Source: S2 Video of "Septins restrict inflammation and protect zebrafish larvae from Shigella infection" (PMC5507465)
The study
The authors inject the bacterium Shigella flexneri into the hindbrain ventricle, a fluid-filled brain cavity, of living zebrafish larvae 3 days after fertilization. They follow bacteria, immune cells and larval survival, and test what septins, proteins of the cytoskeleton, do in the response to infection.

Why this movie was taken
It is part of the basic description of the infection model, before any septin is depleted. A lyz:dsRed larva (neutrophils red) received a low dose (up to about 3,000 bacteria) of S. flexneri M90T expressing GFP (bacteria green). Other host cells are not labelled. Single panel, live confocal imaging; each frame is a maximum intensity projection of optical sections 2 µm apart. The printed clock starts at 0, which is 20 min after injection, and runs to about 19 h 32 min. The caption gives one image per minute, but the file has only about 392 distinct frames, so images that differ are about 3 min apart. Scale bar 50 µm.

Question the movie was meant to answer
After a low dose, what do the neutrophils and the bacteria in the ventricle each do over about 20 h?

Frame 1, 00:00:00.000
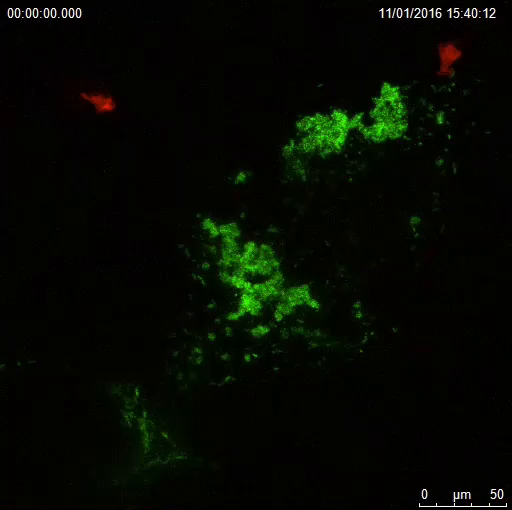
The hindbrain ventricle is a fluid-filled cavity lined by neuroepithelium, and at 3 days the larva defends it with innate cells alone, since adaptive immunity has not matured. Neutrophils, marked by dsRed from the lysozyme C promoter, normally sit in tissue or circulation and migrate toward wound signals and bacterial products, where they engulf and kill microbes. Macrophages are probably nearby too but are unlabelled. *Shigella* has no working flagella, so it must spread by fluid movement, by growth, or inside host cells. The experiment asks whether recruited neutrophils can contain a low dose before it outgrows them.

Twenty minutes after injection, the bacteria are abundant and the neutrophil response has barely begun. Most GFP signal lies in two irregular, lobed masses, each roughly 65–70 µm across, with single bacteria and small clusters scattered around them. A third, thinner deposit of GFP streaks, about 50 µm long, lies beyond the central mass on the side away from the first, perhaps along the ventricle wall. So little time has passed that these masses probably reflect clumping or settling of the inoculum more than growth; uptake by unlabelled macrophages could account for some of the smaller, rounded clusters. Only two neutrophils are in view. One borders the scattered bacteria and the other is well away from them; neither overlaps a large mass, and neither contains obvious GFP. Their irregular, tapered shapes fit motile cells, but one frame cannot show where they are heading.

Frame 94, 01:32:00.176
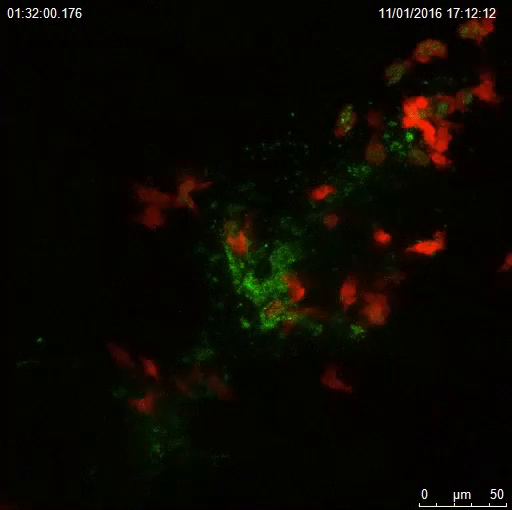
Neutrophils have poured into the ventricle and are dismantling the bacterial masses, from two cells in view to roughly 25. The first arrivals touched the mass nearest the initial neutrophil within 16 min; by about 30–45 min a tight group had formed on and within it, and now only scattered remnants are left. The other mass was engaged later, mostly after an hour, and is thinned but still substantial. Such clustering resembles neutrophil swarming, in which early arrivals release attractants such as leukotriene B4, though bacterial products and the injection wound probably also recruit cells.

Several rounded neutrophils now carry GFP within their outlines. Projection could superimpose separate cells and bacteria, but the overlap persists in cells away from the masses, so phagocytosis is the better reading. The falling GFP probably combines uptake, killing and quenching in acidic phagosomes, with some dispersal; it does not by itself prove bacterial death. The dimmer dsRed in some laden cells might reflect depth or damage.

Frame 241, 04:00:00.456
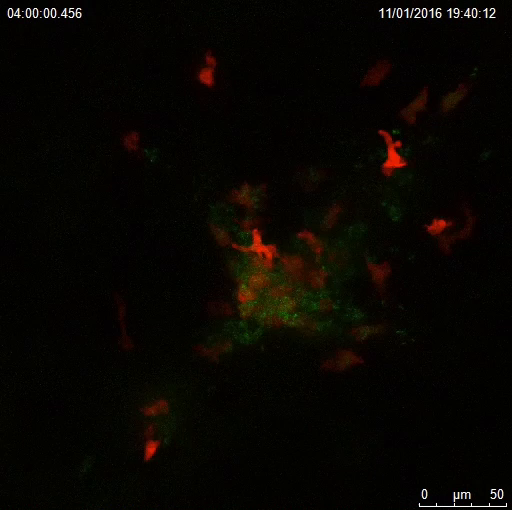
The neutrophil response has shifted from the first mass to the second, and the bacteria are losing ground rather than outgrowing it. The tight group on the first mass loosened within about half an hour, leaving a few neutrophils among faint remnants. Neutrophils then gathered beside the central mass and by 2 h 46 min were spread through it. Its dense GFP has become a dimmer, patchy haze interwoven with dsRed, about a quarter of its starting signal where no neutrophil covers it, without outward growth. This fits continued uptake and killing, though cells stacked in projection could mimic uptake, and bleaching or depth could contribute to the dimming.

Neutrophils in the mass are mostly dim and indistinct, whereas several at its edge or outside it are bright and branched, so responsive cells remain. The dim cells may be deeper, laden with bacteria or damaged. At 3 h 36 min a line of smooth, bright, round profiles ran into the mass; it was absent two minutes before and two minutes after. That is too brief for several cells to crawl in and out or round up and die, so it is probably a detached neutrophil carried past in the ventricular fluid.

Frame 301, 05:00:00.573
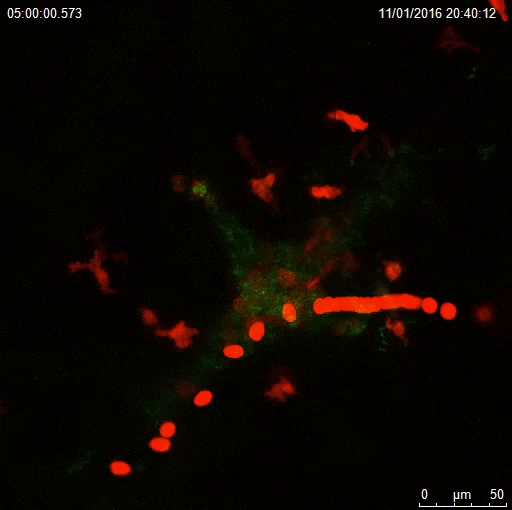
Clearance of the central mass has stalled: neutrophils keep it from expanding, but its GFP is almost unchanged over the last hour. It remains a thin haze with faint extensions, and dim, rounded neutrophil profiles persist inside it. At the end of one extension, a small rounded body with overlapping GFP and dsRed probably represents a laden neutrophil or its remains. A second focus has appeared at the flank of the mass: scattered short GFP rods were clear there by about 4 h 30 min, and branched neutrophils worked among them at about 4 h 40–46 min, yet the rods remained when those cells left. Outside the mass, neutrophils keep changing position and extending branches, so active patrolling continues, though fewer crowd the region of the first mass than at about 4 h 20 min.

The row of bright ovals is probably one rounded neutrophil swept through the ventricular fluid and recorded repeatedly as successive optical sections were collected, not a sudden influx. The ovals match in size and brightness, change orientation as if tumbling, and merge where the cell slowed. A path of roughly 200 µm within one stack is far too fast for crawling. Because neighbouring neutrophils are not duplicated, detachment and fluid transport fit better than whole-larva movement; whether the cell is alive is unclear.

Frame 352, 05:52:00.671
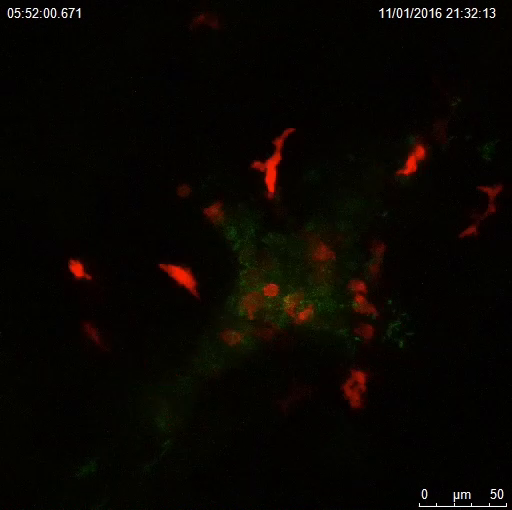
Neutrophils still hold the central bacterial mass in check while the contest at its flank continues. Branched neutrophils returned among the scattered bacteria there by about 5 h 26 min, and some overlapped GFP, consistent with uptake. Several rounder neutrophils now remain beside the site, yet distinct bacterial clusters persist just beyond them, so repeated visits have not cleared it. These bacteria may be surviving, or dead but still fluorescent. The central haze neither expands nor clearly clears, and rounded, dim neutrophils persist within it.

The GFP-laden body at the tip of the extension lost its distinct signal by about 5 h 26 min. The neutrophil now near that site shows little GFP, but digestion, departure and replacement by another cell cannot be separated. Elsewhere, neutrophils switch between branched, curved and spindle shapes as they move, so many remain motile. The row of ovals was gone within two minutes, supporting a single cell swept past rather than an influx, and a second, shorter chain passed near the long extension at 5 h 50 min.

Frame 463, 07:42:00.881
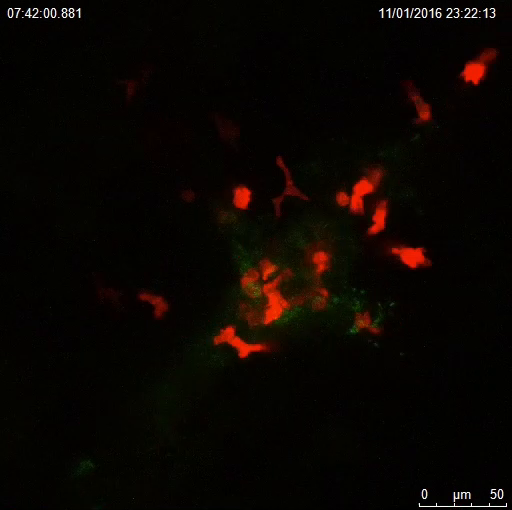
Neutrophils have reinvested the central mass, so containment comes in waves rather than one sustained assault. At about 6 h 10 min, mostly dim cells occupied it. Bright neutrophils accumulated from about 6 h 40 min, and several now cluster tightly at its core while others gather along one side. Persistent bacterial products, or signals from damaged neutrophils, probably renew the recruitment, but the mix of bright and dim cells could also partly reflect depth. Long rows of ovals crossed the field at 6 h 20 min and 6 h 42 min and were each gone two minutes later, so some bright profiles in the core then were cells carried past by fluid; the cluster that has built up since is not.

The bacterial haze is thinner, and its long extension has nearly faded. Rounded neutrophils in the core carry GFP within their outlines across several time points, which supports uptake over chance overlap, though it does not prove killing. The flank bacteria are the exception: neutrophils visit intermittently, and one now sits among them with overlapping GFP, yet distinct bacteria remain without obvious expansion. A small distant patch also persists with no neutrophil beside it, so patrolling is uneven.

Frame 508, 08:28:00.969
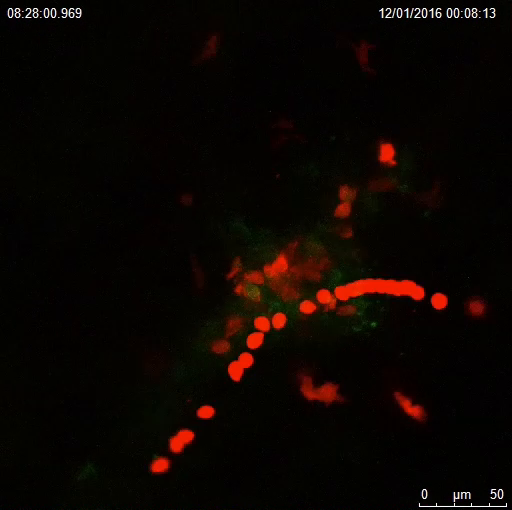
Neutrophils keep occupying the central mass, but the latest wave is relaxing: the tight bright cluster has loosened into mostly dimmer, overlapping cells that cover as much of the core as before, and the group along its side has thinned. One rounded, GFP-laden neutrophil stays at the edge of the core throughout while its neighbours move. This strengthens the case for uptake and suggests the cell is arrested or dying, though its fate is unclear.

The flank bacteria show no net change. Their GFP rose briefly near 8 h, during neutrophil contact, then returned to about its level at 7 h 42 min; such swings within minutes fit shifting or covering of bacteria rather than killing or growth. A neutrophil also reached the distant patch at about 7 h 56 min, then left. The patch remains, so contact alone does not ensure removal.

Chains of rounded profiles appear at 7 h 50 min, 8 h 04 min and now, along different paths. The ventricle therefore repeatedly carries detached neutrophils, probably in fluid moved by cilia and pulsation. Today's path spans over 200 µm, with closely spaced profiles where a cell slowed; more than one cell may contribute.

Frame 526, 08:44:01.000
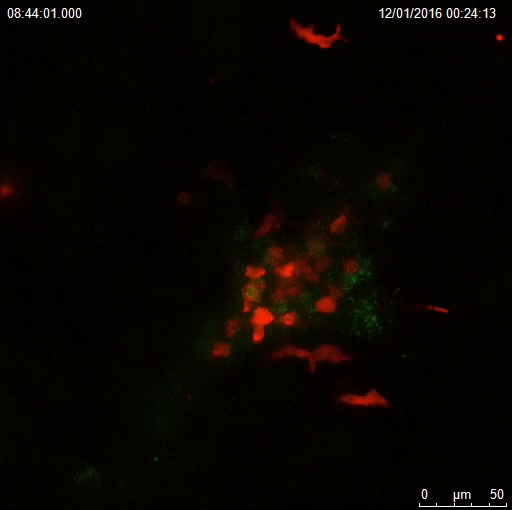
The flank bacteria have rebounded in extent, to roughly double their GFP signal within 15 min, while GFP in the central mass kept falling. The sparse group became two adjoining granular patches by about 8 h 36 min, together some 45 µm long, and stayed that way. A rise within minutes is too fast for division alone. Bacteria more probably shifted into view, dispersed from a clump or escaped from host cells; no bursting cell is visible.

Neutrophils have not entered this patch in force. A bright, curved neutrophil worked between it and the core, then rounded, while other bright cells gathered along the core's edge. Rounded neutrophils now stand more separately in the core, and the GFP-laden one remains in place. Beyond the mass, long branched neutrophils keep crawling.

Fluid also seems to carry dsRed particles only a few micrometres across, recorded as a row of tiny dots at 8 h 40 min. They are probably neutrophil fragments, suggesting some cells are breaking up, though their source is unseen.

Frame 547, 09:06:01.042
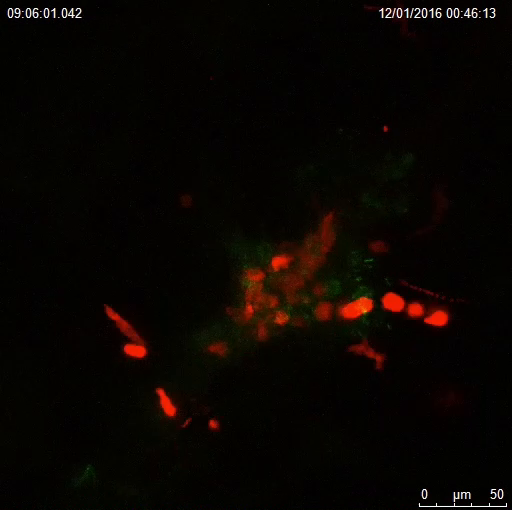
The flank bacteria have held their rebound even as neutrophils reach them. The two granular patches kept their GFP area through 9 h 04 min, and branched neutrophils that touched them from the open side at about 9 h – 9 h 04 min removed no obvious part of them. Several short, rod-like GFP streaks lie beside the patches, probably individual bacteria no longer packed together, though movement during scanning could lengthen them.

The lower patch now seems mostly gone, but a row of bright, swollen ovals has just appeared across it, and one with GFP overlap lies exactly over its site. The row is probably a neutrophil drifting in ventricular fluid and recorded several times, so masking explains the loss better than uptake within two minutes, and the overlap is probably two layers added in projection. A nearby line of dots suggests fluid is again carrying a fragment.

In the core, the long-standing GFP-laden neutrophil is no longer distinct, while another rounded cell developed overlapping GFP by about 8 h 56 min and has stayed put. Uptake therefore probably continues among largely immobile cells, whose survival remains uncertain.

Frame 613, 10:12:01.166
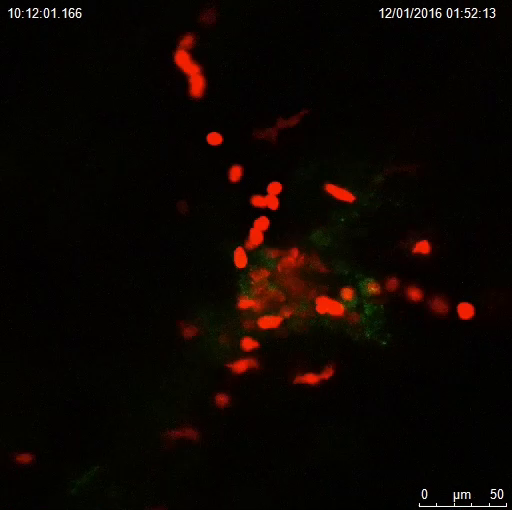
The flank bacteria are building up beside the core and becoming packaged into cell-sized bodies, rather than merely being held in place. The patch hidden by passing cells was fully visible again two minutes later. By about 9 h 26 min it had resolved into rounded, granular lobes roughly 8–12 µm across, and the area of flank GFP roughly doubled over the hour, while GFP in the central mass did not rise. A deeper or brighter view of the whole ventricle would have raised both, so local growth or arrival of bacteria is more likely. The lobes may be bacterial clumps, or bacteria inside unlabelled cells such as macrophages or cells lining the ventricle. *Shigella* can replicate in both macrophages and some non-immune cells in zebrafish (PMC3764221).

Bright neutrophils seem to flood in, but fluid transport probably explains much of this. Rows of rounded profiles recur at 9 h 18 min, 9 h 28 min, 9 h 50 min and now along similar routes, down to the core's edge and out past the flank, with few bright cells at 9 h 40 min. Where they cross the lobes they overlap GFP, which is weak evidence of uptake. Ventricular flow may recirculate the same detached cells. Meanwhile, dim, rounded neutrophils stay packed in the core, and only a few branched cells still crawl around it.

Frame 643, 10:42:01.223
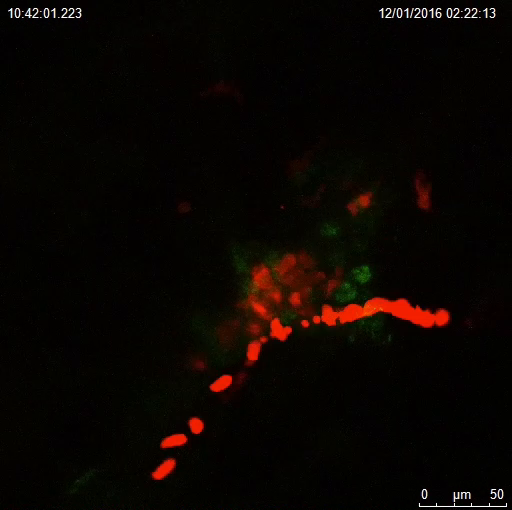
The flank bacteria are now in compact, rounded bodies that resist clearance, while neutrophils pass without removing them. Two granular GFP bodies, each about 10–12 µm across, have kept nearly the same place and shape since about 10 h, and a fainter one lies farther out. Their cell-like size and stability favour bacteria held inside unlabelled host cells, though tight clumps remain possible. The looser lobe with rod-like streaks looks dimmer, but neutrophils beside it from 10 h 28 min and drifting cells now cover part of the site, so its apparent fading is weak evidence of uptake. Overall the flank keeps the larger bacterial signal it gained in the previous hour.

The apparent flood of neutrophils at 10 h 12 min was mostly gone two minutes later, supporting fluid transport. Another row now runs roughly 200 µm past the flank and core, fusing where transport slowed; small dots within it may be fragments. Dim, rounded neutrophils still fill the core, while branched cells outside keep changing shape, one extending a long, thin process by 10 h 22 min.

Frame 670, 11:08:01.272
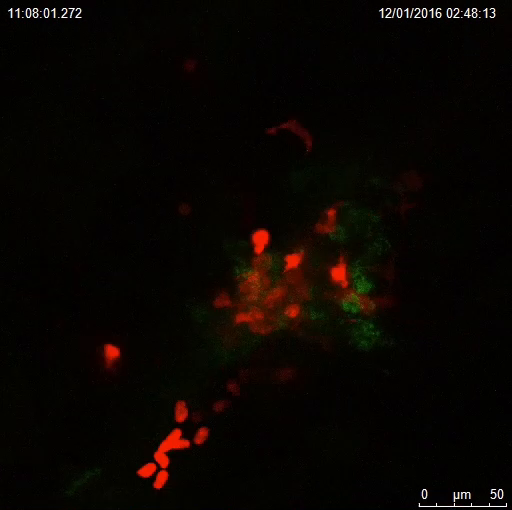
The flank bacteria behave increasingly like cargo held inside host cells, and their signal is still rising. By 10 h 46 min the loose lobe was a granular body about 15 µm across. It and the two brighter bodies then kept their arrangement, with punctate GFP and at times a darker centre, as if bacteria surrounded an unlabelled nucleus. Fainter bodies extend this group toward the other side of the core. Flank GFP grew by roughly a third in under half an hour while the central mass stayed flat. Part of this is the passing row no longer covering the site, but growth inside the bodies is a real possibility. The hosts could be macrophages or cells of the ventricle lining; tight clumps or dying neutrophils that have lost dsRed also remain possible.

Neutrophils repeatedly touch these bodies without removing them. A bright cell between core and flank at 11 h 04 min, and an angular one now against the upper body, look like crawling cells; the smooth ovals farther off still fit fluid transport. Dim, GFP-overlapping neutrophils remain packed in the core.

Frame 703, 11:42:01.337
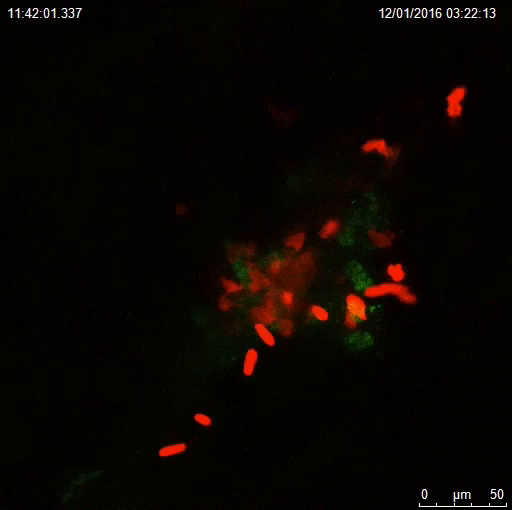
The flank bacteria remain packaged in cell-sized bodies, and neutrophils now press on them most closely. Three granular GFP bodies, each roughly 12–15 µm across, held their order from about 11 h 14 min. This strengthens the reading of bacteria inside unlabelled host cells, though clumps are not excluded. Bright neutrophils were beside the middle body from about 11 h 26 min and touched it by 11 h 36 min, and a bright profile now covers it with overlapping GFP. It may be a neutrophil engulfing bacteria or an infected cell, but smooth ovals are passing along the same line, so simple overlap is equally possible. A few GFP dots beside it could be escaped bacteria or fragments.

Irregular, bright neutrophils changed shape and position above and beyond the flank in successive frames, so motile cells are active alongside the drifting ones. Fluid transport has not stopped: a long row of ovals ran from the flank along the core's lower edge at 11 h 28 min and was gone two minutes later, and more ovals now trail from the core. Dim, rounded neutrophils remain packed in the core, and the flank bacteria neither gain nor lose signal over this half hour.

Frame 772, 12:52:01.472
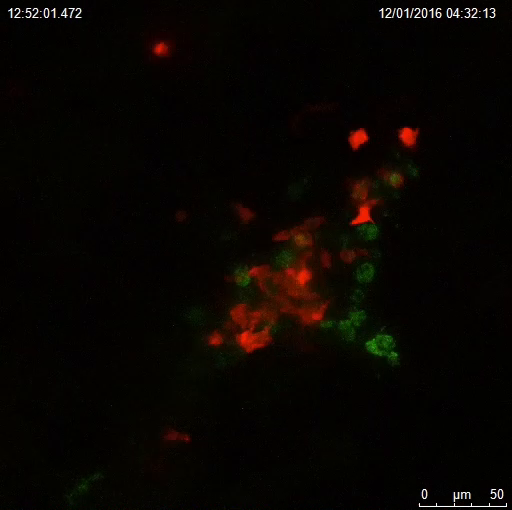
Bacteria at the flank are increasingly confined to discrete host cells, yet their total signal has risen again as neutrophils work around them. Flank GFP grew by more than half since 11 h 42 min while GFP in the core stayed flat. Some of the gain is bodies uncovered or moving toward focus, but multiplication inside host cells is a plausible part. A diffuse granular patch about 30 µm across at the upper flank persisted to 12:04, then gave way by 12:16 to a compact body as bright neutrophils arrived. Spindle-shaped and rounded neutrophils overlapping GFP followed there, and one now has a dsRed rim around a GFP centre, so some uptake is likely, alongside possible dispersal.

The middle body reappeared by 12:16 after the covering cells left, so that contact did not clear it. One body is now a clear ring about 10–12 µm wide, which favours bacteria around an unlabelled nucleus. The lowest body elongated and brightened from 12:28, even after a neutrophil overlapped it; within about 20 min this is too fast for division alone, so movement or a shift toward focus must contribute.

Irregular, bright neutrophils now line the lower core, so the packed core still holds mobile cells. Rows of ovals passed at 11 h 48–54 min and a row of small dots at 12 h 24 min; long rows have since subsided.

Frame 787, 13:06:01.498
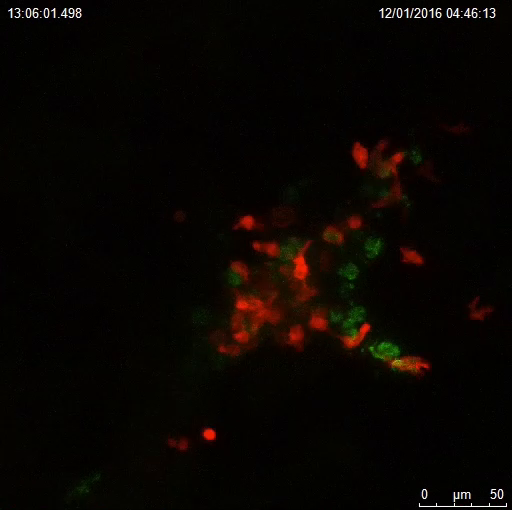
Neutrophils are actively crawling around and between the infected bodies, but they leave most of the flank bacteria in place. The upper and middle GFP bodies remain distinct after close contact with several neutrophils. In the core, bright cells keep changing shape and neighbours, so many there are still motile. At the upper flank, GFP-overlapping neutrophils stretch and shift position. Another near the core keeps a GFP centre and dsRed edge from 13:04, which strengthens the case for uptake.

The lowest body now looks more like a living host cell. It moved about 10 µm toward the adjacent cluster by 12:56, separated from its small satellite, then moved back and elongated by 13:00. *Shigella* cannot swim, so a motile macrophage is a likely carrier, though fluid or tissue movement is possible. Shape change may therefore explain its earlier elongation better than growth. A ragged neutrophil now overlaps the satellite with GFP, perhaps engulfing it. Two bright ovals passed briefly at 12:58, consistent with fluid transport.

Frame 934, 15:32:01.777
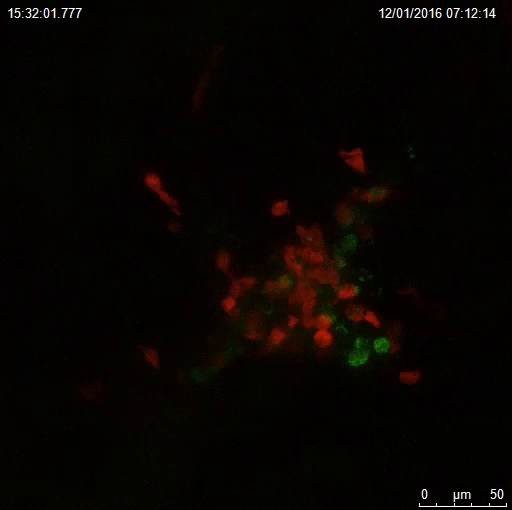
Neutrophils are now dismantling infected host cells, and the flank bacteria are declining after hours of increase. The upper body was intact, granular and about 12 µm across at 14 h 28 min. A neutrophil lay against it at 14 h 30 min, by 14 h 34 min a dsRed mass about 30 µm across with GFP specks inside had taken its place, and within ten minutes only scattered specks remained. Neutrophils therefore probably engulfed or broke up this cell; in zebrafish they are known to scavenge dead infected macrophages and clear debris of infected non-immune cells (PMC3764221). Nearby, crawling neutrophils kept a GFP core while they rounded, stretched and turned between about 14 h and 15 h, which is strong evidence of uptake.

The lower end resists. A bright satellite about 8 µm across was touched and overlapped by neutrophils repeatedly from 13 h 06 min to 14 h 20 min, came free each time, and had joined the lower bodies by 14 h 28 min. Three lower bodies now look rounder and more evenly filled, so their hosts may be rounding up or bacteria multiplying inside. Visible flank GFP has fallen by about 40% since 13 h 06 min, although neutrophils lined the upper flank until about 13 h 56 min and a bright file pressed between core and bodies by 15 h 08 min, hiding some of it.

The distant patch vanished abruptly at about 13 h 20 min, through clearance or displacement. Drifting dots at 13 h 30 min suggest that fluid still carries neutrophil fragments.

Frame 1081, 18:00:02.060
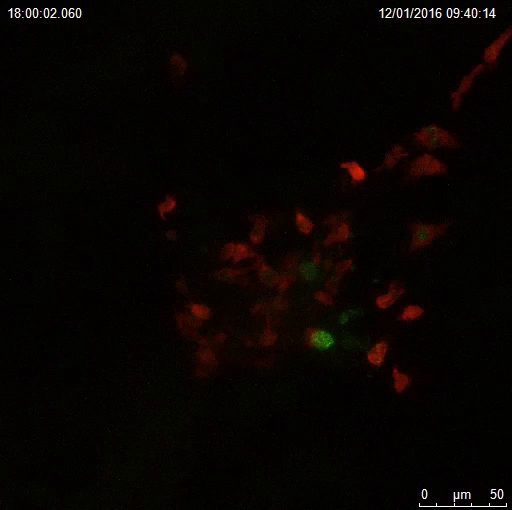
The infection is resolving toward a few remnants as the neutrophil cluster disperses and bacteria persist mainly in one bright host cell. Bright GFP in the whole view has more than halved since 15 h 32 min. The lower bodies were reduced to two clear ones by about 16 h 20 min, came together by about 17 h 02 min, and stayed side by side until 17 h 40 min. Within the next four minutes one of them lost most of its signal, leaving a faint residue beside a single granular body about 12 µm across. That is too quick for digestion alone; its host may have burst or slipped out of depth. No GFP spread outward afterwards, so any release did not seed a visible wider infection.

Motile neutrophils carry bacteria away. Between 15 h 34 min and about 16 h 16 min, neutrophils with a GFP core and dsRed edge crawled out, back and out again along the route beyond the upper flank, changing from round to spindle-shaped without losing the GFP. Neutrophils packed the core's flank side until about 16 h 46 min, then spread out, and several in the tissue or fluid beyond the flank still carry GFP specks. Some may be leaving as attractants fall. A row of ovals at 17 h 56 min shows that fluid still carries detached cells. A dim GFP body persists in the core, so clearance is incomplete.

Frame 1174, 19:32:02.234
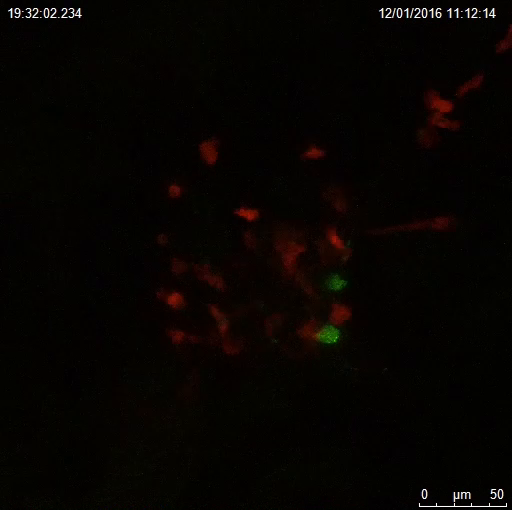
The larva has contained this low dose, though not sterilized the ventricle: the visible bacteria are now almost all in two host cells, and the neutrophil gathering is thinning. The bright GFP body stays granular, rounded and about 12 µm across for another 90 min while neutrophils repeatedly touch it, and the signal of the two bodies together shows no sustained rise, so the bright one's host neither visibly bursts nor is cleared, and net growth is not evident. The dim core body lay closer to it by about 18:28 and looks sharper and brighter from 19:18; a shift toward focus explains this as well as bacterial growth. Faint GFP beside the bright body largely disappeared after 18:16.

Neutrophils remain motile, some stretched along the outward route beyond the flank and one trailing a tail roughly 50 µm long. A GFP-carrying neutrophil rounded up at the upper flank until about 19:02; from 19:04 a GFP-specked neutrophil, probably the same one, moved some 60 µm outward along that route and still carried its specks at about 19:28. This is consistent with retained, engulfed bacteria leaving the site with their host. Fewer cells occupy the core, probably through dispersal as attractants decline, though death could contribute and fading dsRed exaggerates the loss. GFP alone cannot show whether the remaining bacteria are alive.

